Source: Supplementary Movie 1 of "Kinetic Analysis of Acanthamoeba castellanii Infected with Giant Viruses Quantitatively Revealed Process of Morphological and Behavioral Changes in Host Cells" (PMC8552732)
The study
The authors film cultures of the free-living amoeba A. castellanii given one of four giant viruses isolated in Japan, and use their own image analysis program (PKA3) to measure the shape, movement and number of the cells over time.

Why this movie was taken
It is the kyotovirus (family Marseilleviridae) set. Four wells of one microplate were filmed in parallel by phase contrast with a ×20 objective; there is no stain or fluorescent marker. The number in each panel is the multiplicity of infection (MOI, virus per amoeba): 0, uninfected control (top left); 1 (top right); 10 (bottom left); 100 (bottom right). All wells were prepared at 20,000 amoebae per ml in PYG medium. The plate stood under the microscope for 2 h, then one image was taken every 40 s for 32 h, so the movie covers about 2 to 34 h after virus was added; 3 s of movie is 1 h. The field moves between wells, so images may shake. No scale bar or clock is shown.

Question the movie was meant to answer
Do the shape, movement and number of amoebae differ over time between uninfected and kyotovirus-treated wells, and does the dose matter?

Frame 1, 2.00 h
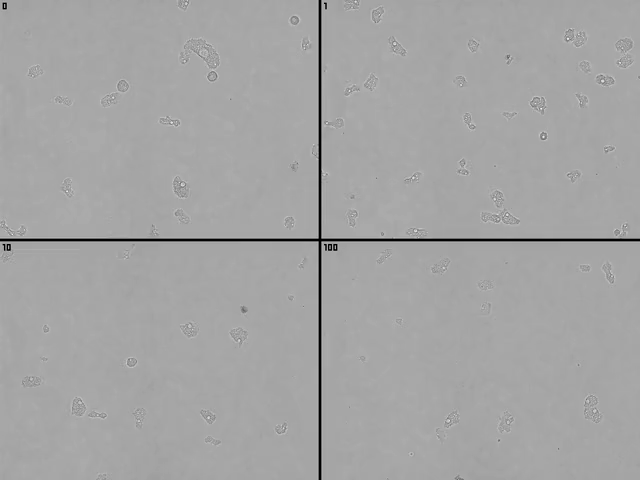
Acanthamoeba trophozoites live by crawling and eating: actin polymerisation pushes out flat pseudopods and spiky acanthopodia, adhesion gives traction, and the cells engulf particles or drink medium such as this PYG broth. A contractile vacuole expels the water that enters by osmosis, and well-fed cells divide by binary fission. In other work, marseilleviruses exploit this appetite, entering by phagocytosis or related uptake, building a factory in the cytoplasm and usually lysing the host. The experiment asks whether kyotovirus changes shape, crawling or cell number, and whether more virus per amoeba acts sooner or more strongly.

At 2 h, most amoebae in all four wells are still attached trophozoites, with irregular, elongated or lobed outlines and granular cytoplasm. Many contain a clear round vacuole, probably the contractile vacuole, though a food vacuole can look similar. The few rounded cells include some in the uninfected well, so rounding alone does not mark infection; those cells may be dividing, loosely attached or stressed. The control also holds one very large body, either a multinucleate cell or several pressed together. Virions are too small to see here, so uptake may already have occurred invisibly. The MOI 1 field starts with the most cells, so later numbers should be compared with each well's own start.

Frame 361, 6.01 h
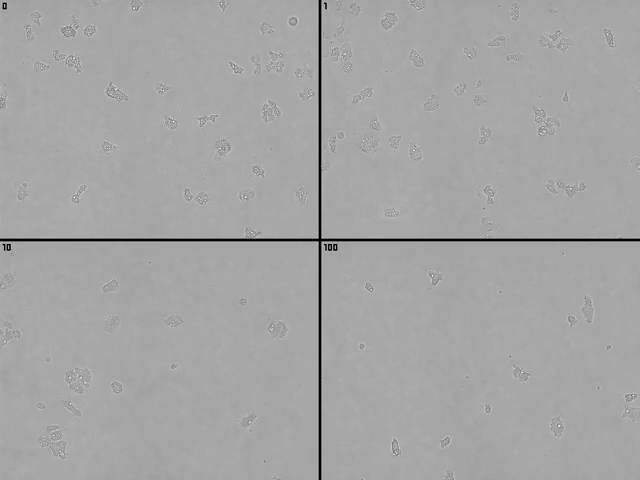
The amoebae are still crawling and reshaping in every well, so four hours on, no dose has stopped movement or caused obvious mass lysis. Irregular, vacuolated trophozoites have changed places repeatedly, which takes continued actin-driven protrusion and adhesion. The control field now holds nearly twice its starting number, but most of that rise came within the first 40 min, too fast for fission alone; cells probably crawled in or settled. MOI 1 stays crowded, while MOI 10 and 100 stay sparse.

At MOI 100 several cells look small and compact beside well-spread neighbours. This could be early loss of spreading, but small cells were there at 2 h, so it is only a hint. In other work marseilleviruses build factories within hours; none can be identified here.

One round control cell has stayed put throughout, so it is not simply dividing and is probably a cyst or an inactive cell. Cells touch in groups at MOI 10, but also in the control and at MOI 1, so contact does not mark infection.

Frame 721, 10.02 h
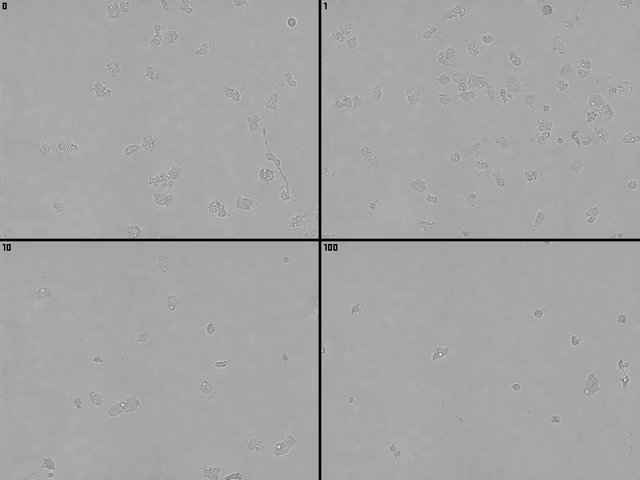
The amoebae still crawl at every dose, but the MOI 100 population looks increasingly compact. Several of its cells are small and rounded with little visible lamella, strengthening the earlier hint of reduced spreading. Infection could be weakening actin protrusion or adhesion, but well-spread, vacuolated neighbours remain, and there is no clear lysis. MOI 10 holds a similar mix of spread and compact cells.

MOI 1 has become markedly more crowded, so this dose has not yet stopped growth or emptied the field; division and immigration probably both contribute. MOI 10 and 100 hold about as many cells as at 2 h, a first hint that dose affects number. The control gained cells, then thinned sharply in the last 40 min while its immobile round cell stayed put, so amoebae probably crawled out or detached. Such swings make one field's count a poor measure of growth.

Long, thin strands join or trail from control cells from about 7 h onward. They could be stretched division bridges or retraction fibres. Similar strands at MOI 10 and 100 are therefore not specific to infection.

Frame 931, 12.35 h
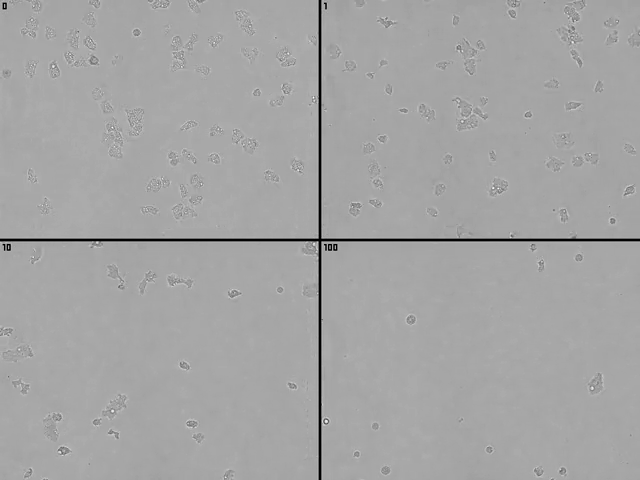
The MOI 100 amoebae are losing their crawling form. Most are now small, smooth and round, while the one large spread cell keeps its vacuole and changes outline but has barely left its spot all interval. Earlier, this well still held several irregular, moving cells. Failing actin protrusion and adhesion, as the virus takes over the cell, would explain this. Early encystment or general stress could look the same, and I see no ghosts or widespread debris to suggest lysis.

The control has refilled to well above its 10 h number with broad, granular trophozoites, which supports the view that its thinning was movement out of view. Its cyst-like cell, fixed until about 10.2 h, was then shifted in steps, often with amoebae touching it, and reached the edge of view by about 11.7 h, so the round cells now in view are others.

At MOI 1, the field thinned near 12 h and then partly recovered; more of its cells now look small and angular. MOI 10 keeps a mix of lobed and compact cells. A slower, dose-dependent effect is possible, but these two wells do not yet establish it.

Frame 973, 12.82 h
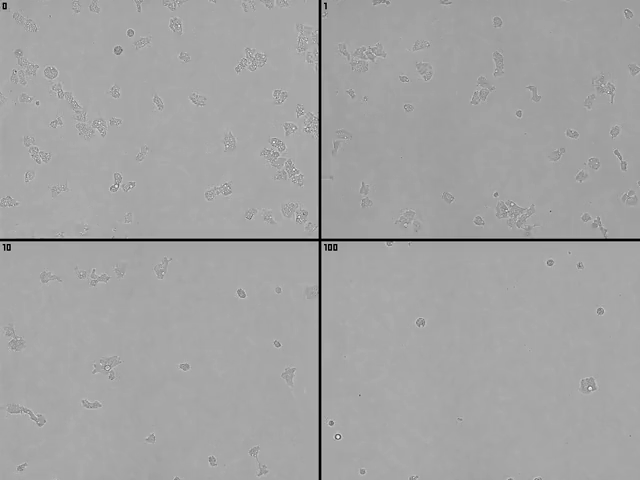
Motility at MOI 100 has not collapsed as broadly as my last note suggested. One small, lobed amoeba crawled from near the top almost to the bottom of the field in about 20 min, which needs working actin protrusion and adhesion. Its neighbours mostly stay round. One shifted slowly without obvious pseudopods, either crawling weakly or drifting, while the large vacuolated cell again changed outline near its old spot. So cells in this well differ in how impaired they are, perhaps through unequal infection. The count barely changed, and lysis is still not evident.

At MOI 1, amoebae joined a large vacuolated cell low in the field, building a loose group while an earlier one dispersed; aggregates also form in the control. Two small bodies there were briefly linked by a long thread, and similar links appear at MOI 10, probably division bridges or retraction fibres. One control cell is now large, round and granular, possibly rounding for mitosis.

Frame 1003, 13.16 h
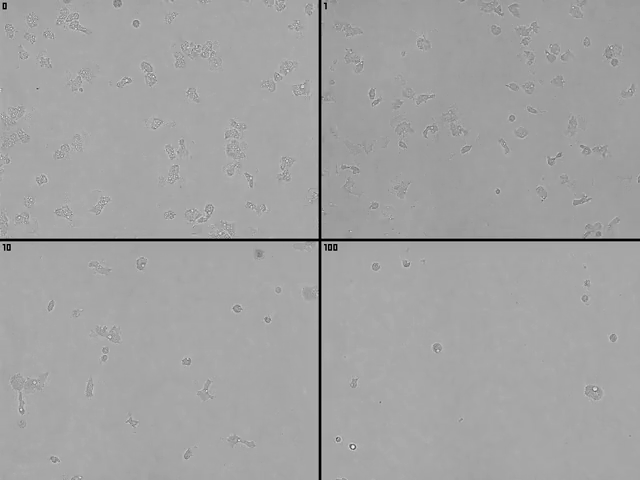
Most rounded amoebae at MOI 100 now seem to be carried along rather than crawling. Several, far apart, shifted slowly and steadily the same way without pseudopods, while small specks on the bottom stayed put. That suggests weak adhesion with a gentle current, and it favours drift over weak crawling for the slow mover in my last note. The still specks also make stage movement unlikely, but smooth round control cells shifted too, so displacement alone does not mark infection. One small cell briefly stretched, rounded up and travelled to its lobed neighbour, so some motility persists. The large vacuolated cell drew in its lobes and became smoother, consistent with further loss of spreading. Lysis is still not visible.

At MOI 1, the low group broke up and its amoebae dispersed, many spread thinly, so that contact was temporary. The thread-linked pair at MOI 10 seems to have drawn together, which weakens the division-bridge reading. The control's large round cell is no longer recognisable; it may have respread or divided, but I cannot identify daughters.

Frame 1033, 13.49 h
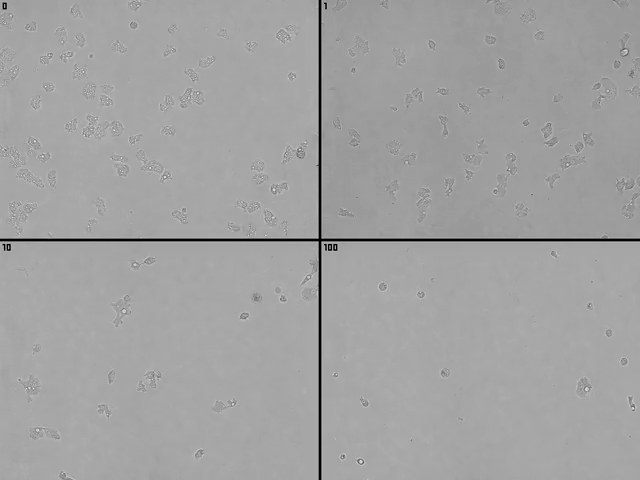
The MOI 100 population still divides into weakly held round cells and a few that can crawl. Most rounded amoebae kept sliding the same way without pseudopods, by unequal distances, while the large vacuolated cell shifted slightly the opposite way. A stage shift would move all of them equally, so a current acting on poorly attached cells is now the better reading. That large cell pushed out lobes again within minutes and ends with a ruffled margin, so my last note was wrong to read its smoothing as progressive loss of spreading: its actin machinery still cycles. A small elongated amoeba also entered at the edge.

At MOI 10, the drawn-out cell in the lower left became a long, thick body, then shortened into a lobed form, as contraction of a stretched tail would produce. A dark round cell drifted unchanged, so poor attachment is not unique to MOI 100.

Control and MOI 1 amoebae kept crawling, and a control cluster formed and loosened within minutes. No lysis is evident.

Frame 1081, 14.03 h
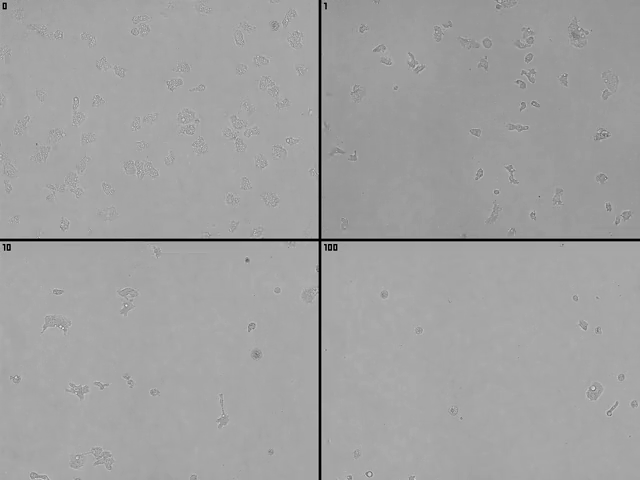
Motility survives even at MOI 100. A small amoeba came in from the side of the field at about 13.7 h, brushed a drifting round cell, passed close by the large vacuolated cell and crawled on in the opposite direction to the drift, which takes working adhesion and actin protrusion. Because it entered from outside, it is a newcomer and not a daughter of the large cell. A second elongated amoeba kept bending and stretching on the other side of that cell. The large cell is smoother again, but earlier reversals warn against reading this as decline. The round cells kept sliding by unequal amounts, as a current acting on poorly held cells would produce.

At MOI 1, the field lost roughly a third of its amoebae, while one compact body, probably a cyst or inactive cell, stayed fixed. A stage shift is therefore unlikely, and without visible debris the cells probably crawled out. The remaining ones look smaller and more angular, though a focus change near 13.85 h exaggerates this.

At MOI 10, one amoeba stretched out a long, thin tail, probably a rear that failed to detach. Control cells remain crowded, spread and granular.

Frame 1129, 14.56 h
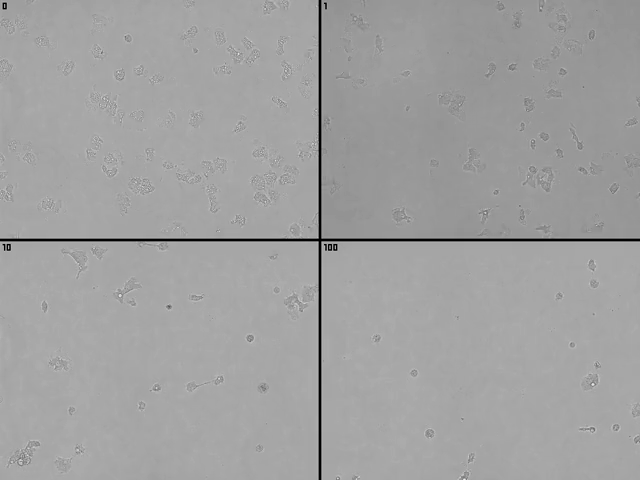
Kyotovirus-treated amoebae still differ greatly from one another. At MOI 100 the rounded cells kept sliding the same way, and others were carried in at the upstream edge, so the slightly higher count reflects inflow, not growth. The large vacuolated cell again edged against that flow. Beside it a small amoeba repeatedly stretched into a rod, shortened and stretched again without getting far: its cytoskeleton still contracts, but elongation gives it little net travel.

At MOI 10 a lobed amoeba rounded up and stayed round for about 20 min, perhaps from failing adhesion, although mitotic rounding is possible. The long-tailed cell drew in its tail; two bodies then lay together there and ended joined by a thread. That could be fission, but two cells separating after contact would look alike.

MOI 1 partly refilled around an unmoved compact body, supporting migration out and back. Several of its amoebae are broad and thinly spread, weakening my hint of shrinkage. Controls remain crowded. No lysis is evident.

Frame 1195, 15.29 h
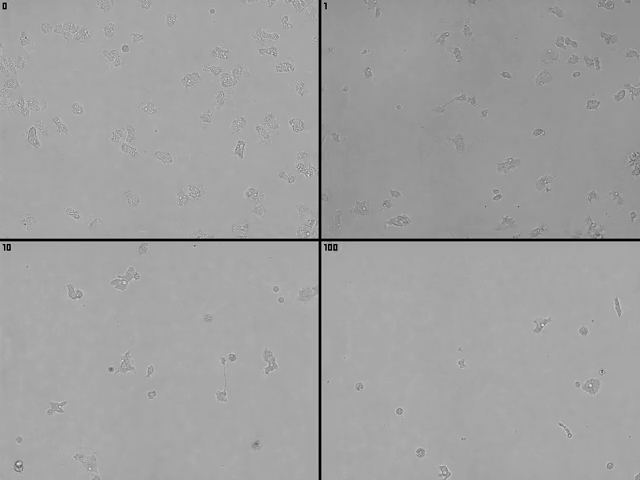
Crawling continues at MOI 100. A broad, lobed, vacuolated amoeba entered at the edge, passed against the large stationary cell and then left it by a route that diverged from the drift, which takes strong protrusion and adhesion. Meanwhile the small rod-shaped cell kept bending and shortening with little net travel, and a second cell cycled into a similar rod. The rounded cells slid on intact, as some did at MOI 10, so weak attachment spans both higher doses but does not mean prompt death.

At MOI 10 the thread between the paired bodies vanished within about 20 min. Later a new, longer thread joined a small body to a lobed one nearby, so such links may form repeatedly rather than each marking a fission.

At MOI 1 a dumbbell-shaped body drew out until only a thin thread linked two ends, and what is probably the same pair remained linked at the end. Slow cytokinesis would fit, but so would a tethered tail. Controls stay crowded and motile; no lysis is evident.

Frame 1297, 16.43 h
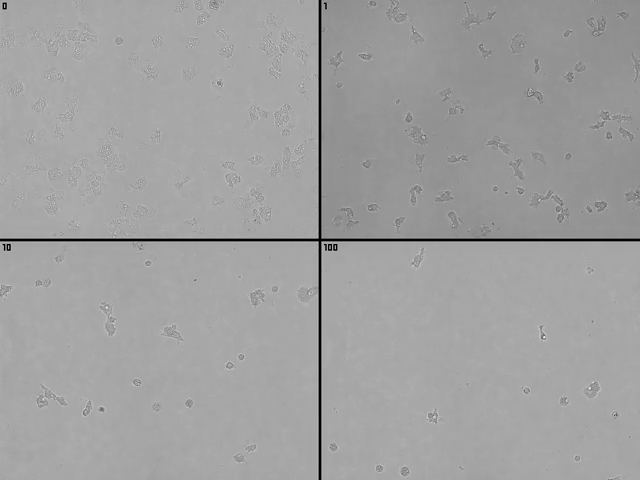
At MOI 100, elongated amoebae can still pull themselves along. What appears to be the earlier rod-shaped cell advanced steadily against the drift, alternately bent and compact, and ends as a narrow-waisted dumbbell. My view that elongation gave it little net travel no longer holds: its adhesion and contraction are still coupled. A lobed, vacuolated amoeba also climbed from the downstream edge against the flow, then slowed and compacted. The rounded neighbours kept sliding downstream intact. Such lasting contrast within one well probably means unequal or unproductive infection, though stress or early encystment could produce the round cells too.

At MOI 10, the long thread disappeared within about 20 min, and lobed crawlers persist among drifting round cells. At MOI 1, a thread between what is probably the same pair shortened, lengthened again, then vanished, which fits a stretchable tether better than one steadily completed cytokinesis. MOI 1 and control stay crowded with motile trophozoites. No lysis is evident.

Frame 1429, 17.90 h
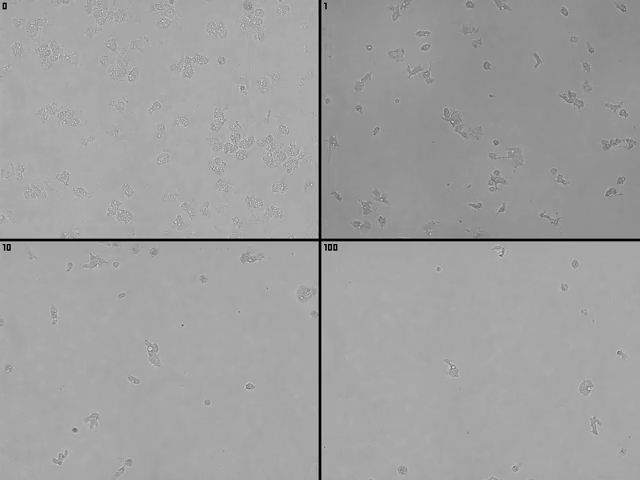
The fate of amoebae at MOI 100 is still split cell by cell. What appears to be the narrow-waisted crawler kept going against the drift and reached the upstream edge, and a lobed, vacuolated amoeba crossed from that edge to mid-field, so both still couple actin protrusion to adhesion. A third elongated amoeba came in from the side, pressed against the large stationary cell and ended beyond it. The cell that had climbed upstream and compacted has moved back downstream to the edge, so its climb was not sustained.

Rounded neighbours mostly slid on intact, but one near the downstream edge stayed put for the whole interval. Rounding therefore does not always mean poor attachment; that cell could be encysting or simply inactive.

At MOI 10, a small spindle-shaped amoeba held its place for about 45 min while lobed neighbours reshaped and moved, so an elongated form need not mean crawling. MOI 1 remains crowded with a mix of broad and compact cells. Control amoebae packed together near 16.9 h and dispersed within about 15 min. No lysis is evident.

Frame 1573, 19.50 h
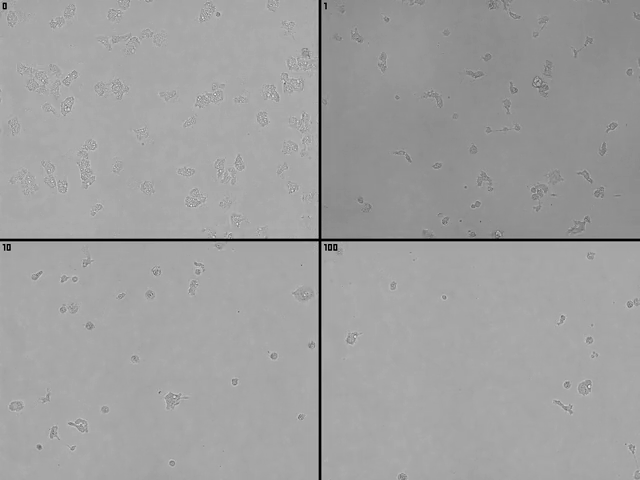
Rounded amoebae are building up in the MOI 10 field, bringing it closer to MOI 100. Some of this is transport, because a loose group drifted in from the upstream edge from about 18.7 h, so the count says little about how many cells rounded here. Poor adhesion from infection would fit, though early encystment or stress could look the same. A large, lobed, vacuolated amoeba in this well still ruffles, but it shifted slowly downstream.

At MOI 100, the lobed, vacuolated crawler crossed steadily from mid-field almost to the side edge, across the drift and slightly against it. A rod-shaped amoeba entered from the opposite side, reached the large stationary cell and probably continued upstream. Motility has thus persisted past 17 h of exposure in some cells.

At MOI 1, a few small, smooth round cells gathered low in the field from about 18.3 h, an early sign of lost spreading, though most neighbours are still irregular and crawling. Two small bodies stayed thread-linked from about 19.2 h, and the thread ends with a bead near its middle. Beading occurs in stretched tethers, but a midbody is possible. Controls remain broad and granular, with no lysis evident.

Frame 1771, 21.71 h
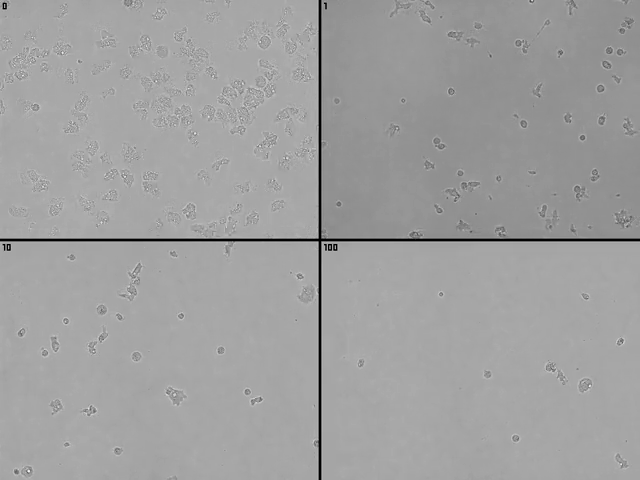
Rounding at MOI 1 is spreading from a few cells to many. From about 20.6 h, many have become small, smooth and compact, especially along one side of the field, where irregular crawlers predominated before. Virus spreading from the first infected cells to others could explain a delayed loss of spreading at low dose, but stress or early encystment could too. The sharper phase contrast may exaggerate the change. Lobed cells remain. The beaded thread stretched, collapsed near 19.8 h as its ends drew together, and a thread between what is probably the same pair was back within minutes and lasted to about 20.2 h. Such repeated recoil and stretching fits an elastic tether better than a single cytokinesis.

The control became and stayed more crowded from about 20.2 h, unlike its earlier brief swings. Division probably contributes alongside migration, and a few large round cells could be mitotic.

At MOI 10 the rounded build-up did not continue: lobed amoebae are again common, and the large vacuolated one held its place while reshaping. At MOI 100 fewer cells remain in view, but elongated amoebae still stretch and contract near the large stationary cell. Outflow could explain the loss; no lysis is evident.

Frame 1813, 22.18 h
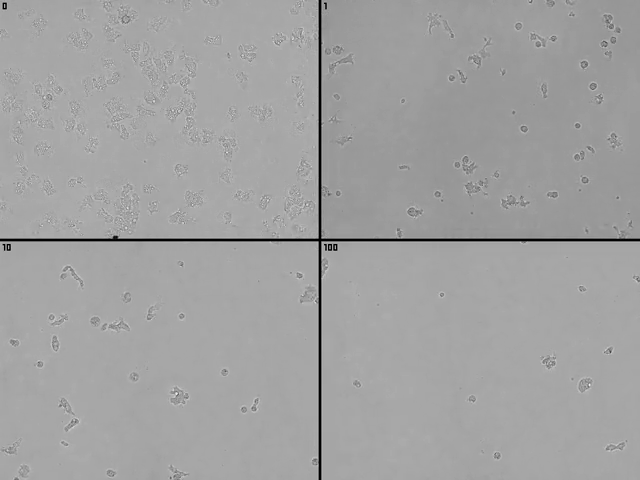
At MOI 1, rounding now separates from detachment. Most smooth, round amoebae held nearly the same places, with small shifts in different directions, while lobed neighbours crawled between them, touched them and gathered in loose groups low in the field. The round cells have probably stopped productive protrusion but keep some grip. Early infection or encystment fits, and the continued crawling nearby argues against a uniformly hostile medium. The long thread near the top has gone.

At MOI 100, the two amoebae beside the large stationary cell pressed into one compact body by about 21.86 h, then spread as a multilobed mass. They may be tightly overlapped; fusion cannot be shown. An elongated amoeba near the downstream edge moved against the drift and stretched into a dumbbell, so contractility persists.

At MOI 10, lobed cells crawled among round ones, of which some drifted and others stayed. Controls remain crowded and motile; their large round cells yielded no traceable daughters. No lysis is evident.

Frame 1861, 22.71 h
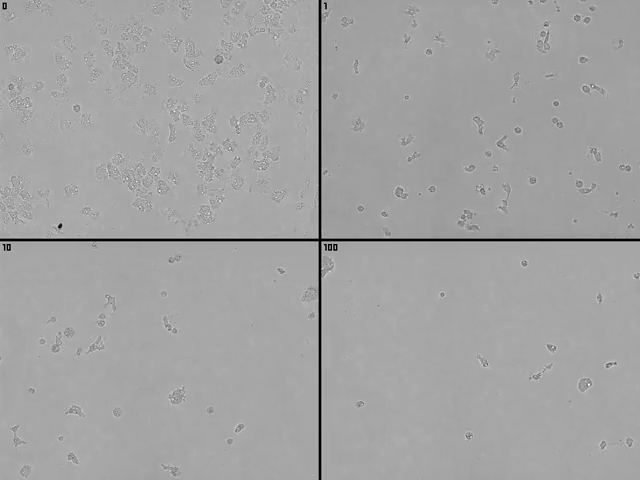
An amoeba at MOI 100 may be dividing after more than 20 h of exposure. The dumbbell near the downstream edge has drawn its waist out to a fine, beaded thread while its ends compacted into two similar bodies. The pair kept its length until about 22.3 h as the waist narrowed, which would fit cytokinesis, then lengthened by nearly half as the two ends moved apart. That later stretch means traction by the ends could have drawn out the thread. This is the best fission candidate so far, but separation is incomplete and a tether could look the same.

The multilobed mass there came apart into at least three bodies by 22.44 h; one crawled away, another is now narrow-waisted. This argues against lasting fusion, but the extra body could be a daughter or a previously hidden cell.

At MOI 10, round cells slid the same way while the large vacuolated amoeba stayed put, smoothed and ruffled again, so its adhesion and protrusion persist. At MOI 1, crawlers gathered and dispersed among mostly stationary round cells. Controls remain crowded and motile. No lysis is evident.

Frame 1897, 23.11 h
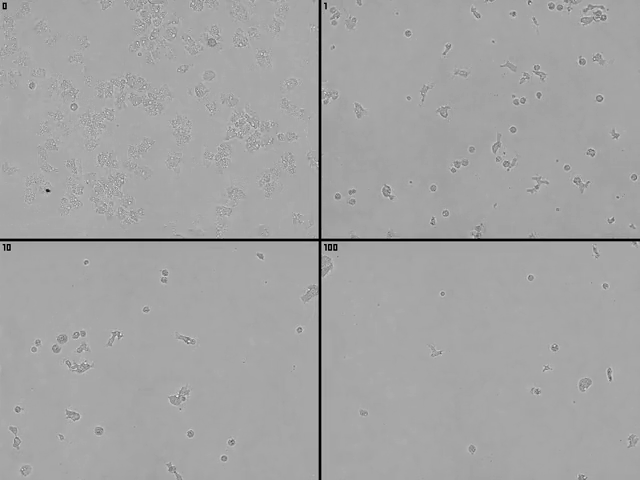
The best fission candidate at MOI 100 no longer looks convincing. Its two bodies stayed linked by a thread until about 22.98 h, then within minutes a single stretched body occupied the place, and it has since become lobed. Recoil of a contractile tether would explain that, reversing my tentative reading of cytokinesis, unless one body slipped out of view. Nearby, the narrow-waisted amoeba parted by about 22.84 h into two unequal bodies that drew slowly apart. That could be fission or two touching cells separating.

Elsewhere in this well, an elongated amoeba crawled upstream while round neighbours slid past fixed specks, so adhesion and protrusion persist. Round cells at MOI 10 also drifted, while the large vacuolated amoeba held on and reshaped.

At MOI 1, a long thread between two bodies appeared and vanished within minutes. Three compact cells gathered by 22.98 h and stayed smooth and round, perhaps adding to the inactive population, while crawlers kept moving among them. Controls remain crowded and motile. No lysis is evident.

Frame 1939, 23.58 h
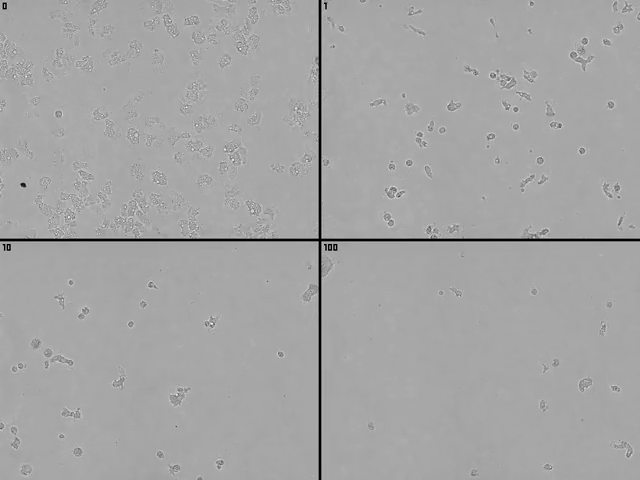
Some of the rounded amoebae at MOI 1 are losing their grip. They mostly held their places at first, but from about 23.34 h several widely separated ones slid the same way without pseudopods. Another smooth round cell, a large cell low in the field and a nearby speck barely moved, so a stage shift is unlikely and rounding still does not always bring detachment. Adhesion may be failing later at this dose, as delayed viral spread would predict, but a stronger current acting on the weakest cells could also explain it. Lobed neighbours still crawled and formed a loose group in the upper field.

At MOI 100, a small branched amoeba crawled upstream to a round cell that also held its place, while other round cells drifted, one of them onto a second branched amoeba that stayed put. A lobed crawler at MOI 10 likewise moved against the drift.

In the control, a large round cell travelled out of view, opposite to another round body, perhaps pushed by crawling neighbours. That makes mitotic arrest in place an unlikely explanation for its roundness. No lysis is evident.

